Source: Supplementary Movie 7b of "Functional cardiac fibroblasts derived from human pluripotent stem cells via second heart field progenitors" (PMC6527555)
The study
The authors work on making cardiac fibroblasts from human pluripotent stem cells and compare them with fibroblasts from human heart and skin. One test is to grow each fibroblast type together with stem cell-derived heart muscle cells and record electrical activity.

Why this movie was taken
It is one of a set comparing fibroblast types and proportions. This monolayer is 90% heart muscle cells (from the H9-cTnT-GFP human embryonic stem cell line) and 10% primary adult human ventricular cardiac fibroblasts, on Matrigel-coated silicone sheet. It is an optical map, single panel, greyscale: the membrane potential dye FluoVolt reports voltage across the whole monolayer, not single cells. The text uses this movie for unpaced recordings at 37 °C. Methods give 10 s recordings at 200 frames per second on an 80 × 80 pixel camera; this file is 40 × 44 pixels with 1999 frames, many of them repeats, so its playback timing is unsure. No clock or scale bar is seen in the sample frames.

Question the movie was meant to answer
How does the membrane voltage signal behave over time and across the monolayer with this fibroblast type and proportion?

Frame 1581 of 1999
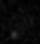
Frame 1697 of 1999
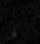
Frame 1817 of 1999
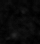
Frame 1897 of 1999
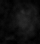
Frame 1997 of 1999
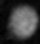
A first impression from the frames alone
The pacemaker appears to slow over the last cycles, which the notes' single mean of about 118 frames hides. Patch strength can be used as a clock. Frame 1581 is about as strong as 1465, and 1697 is weaker than 1581, so those cycles lasted roughly 116-118 frames. Frames 1697 and 1817 match 120 frames apart. Frame 1939 falls 122 frames after 1817 yet is fainter, so the last interval exceeds about 122 frames. Frame 1997 gives a second line of evidence: if onset 17 had come 118 frames after onset 16, the sheet should look as far repolarised as at frames 343 or 1882, but it is clearly brighter and nearer to frame 457, an earlier phase. This weakens my statement in note 20 that the last cycle held near 118. Falling pacemaker current, cooling, dye phototoxicity or ordinary rate fluctuation are possible causes (inference). Unevenly repeated frames could mimic a few frames of delay.

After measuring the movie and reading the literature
Last two beats slightly late: probably rhythm jitter
In one sheet of lab-grown human heart cells the last 2 of 16 gaps between beats are about 2-3% longer than the earlier average, but one early gap was nearly as long, so this looks like normal beat-to-beat wobble more than a pacemaker winding down.

Two limits come first. Only every fourth frame was available, so brief frame repeats cannot be excluded, and the movie ends with the long intervals, so continued slowing cannot be tested.

The sheet beats spontaneously from a small focus on its lower-left edge. I timed the half-rise of 17 beats in all 628 active pixels. Intervals average 118.7 file frames, SD 1.6. Two of 16 intervals, the last two, are long: 120.7 and 122.0. They are long in every region and at two thresholds, so the first reader's brightness clock had the direction right.

Slowing over the last cycles is weaker than it sounds. There is no trend (rho 0.006), although the test would usually catch a 4-6 frame ramp. The second interval, 121.0, exceeds the fifteenth, and intervals 13-14 are among the shortest. The best change point does fall before the last two, but at p = 0.08, or 0.20-0.35 if neighbouring intervals are correlated. In favour of a change, the last pair has a permutation p of 0.017, chosen after looking; any adjacent pair this long occurs in 24% of reorderings.

Frame 1997 is partly an artefact. The last two kept frames are nearly identical while the sheet is repolarising, so it looks about 3 frames too young.

What is seen is small and confined to diastole: interval follows diastolic time (r 0.97) and not action potential duration (r 0.01). Late conduction and earliest site are steady, though the first three beats conducted faster. Later diastolic take-off at the same focus is an inference; its cause is untested.

Repeated frames remain a live rival. Background frame-to-frame change is about 5% low in the last two intervals and leans the wrong way against interval length (r -0.49, p 0.055). Yet intervals 1 and 3 are equally low, and action potentials did not stretch.

Of two other testable movies, neither shows a late pair: the all-cardiomyocyte sheet wanders by up to 4 frames and also ends on a long beat, and the 10% stem-cell-derived fibroblast sheet speeds up.

The paper plots one mean rate per monolayer and near-even bands; I found no beat intervals. Published control hESC clusters have a mean interval CV of 2.0%; this sheet has 1.35% in a shorter record. The finding is most likely ordinary variability, correctly glimpsed and over-read. Minutes of native-rate recording would decide.

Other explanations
1. Start of progressive slowing (cooling, phototoxicity, falling pacemaker current), about 10%. For: the last two intervals rise in sequence; centre baseline and, late, peak fall slightly (baseline 17 to 7, peak 188 to 180), which may be bleaching or drift. Against: no rise through interval 14; late APD and conduction unchanged; 7a accelerates under the same dye method. A late ramp of 1.5 frames per beat over four intervals would usually have given a larger change-point statistic (93% of simulations above 3.2, observed 3.09), but 1 per beat would be missed about half the time. Causes untested.

2. Unevenly repeated frames, about 15%. For: the first reader's background says many frames repeat; the ends are held; background frame-to-frame change is low in the last two intervals (d squared 0.945 and 0.958 of mean, SE about 0.03) and correlates negatively with interval length (r -0.49, p 0.055; -0.6 for mean absolute change). Against: intervals 1 and 3 are as low; the deficit is similar in systole, where repeats would have stretched APD, and APD did not change; no held 4-frame step away from the ends. Not excluded at native frame resolution.

3. Shift of pacemaker site: not seen in late beats.

4. Baseline or threshold drift: rejected, per-beat thresholds give the same intervals.

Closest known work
Nearest: PMC6773847 (passages read). Untreated hESC and hiPSC cardiomyocyte clusters have interval CV 0.020 and 0.030 at about 1.3 Hz. Same: unpaced human cells with jitter of this size. Differs: clusters, electrodes, no fibroblasts, longer records. What is left as new is only that one 10% adult-fibroblast sheet shows jitter of this order; no new phenomenon.

PMC6403385 (passages read): hiPSC-CM interbeat intervals show correlated fluctuation and are sensitive to temperature and other small changes. Same: slow wander. Differs: 30 min recordings, aggregates.

PMC4736407 (passages read): murine adult cardiac fibroblasts with ESC-CMs beat very irregularly (CV 40.5%). Same: adult cardiac fibroblast co-culture. Differs: mouse, far larger irregularity. It cites Mandel 2012 and Kucera 2000 on beat-rate variability, not opened.

PMC9541716 (passages read): interval variability in murine ventricular cultures with edge origin. Differs: mouse, electrodes, origin switches.

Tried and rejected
- Trend over 16 intervals: none, with adequate power for a 4-6 frame ramp.
- Change point: before interval 15, p 0.08, weaker with serial correlation.
- Quadratic slow-fast-slow shape: p 0.058, post hoc.
- Background noise as a clock for repeated frames: error about 3%, as large as the effect; leans weakly towards repeats but not specific.
- 7b and 8b share image size: not the same recording.
- Late shift of focus, APD or conduction: none.
- Frame 1997 as independent evidence: weakened by the held file end.

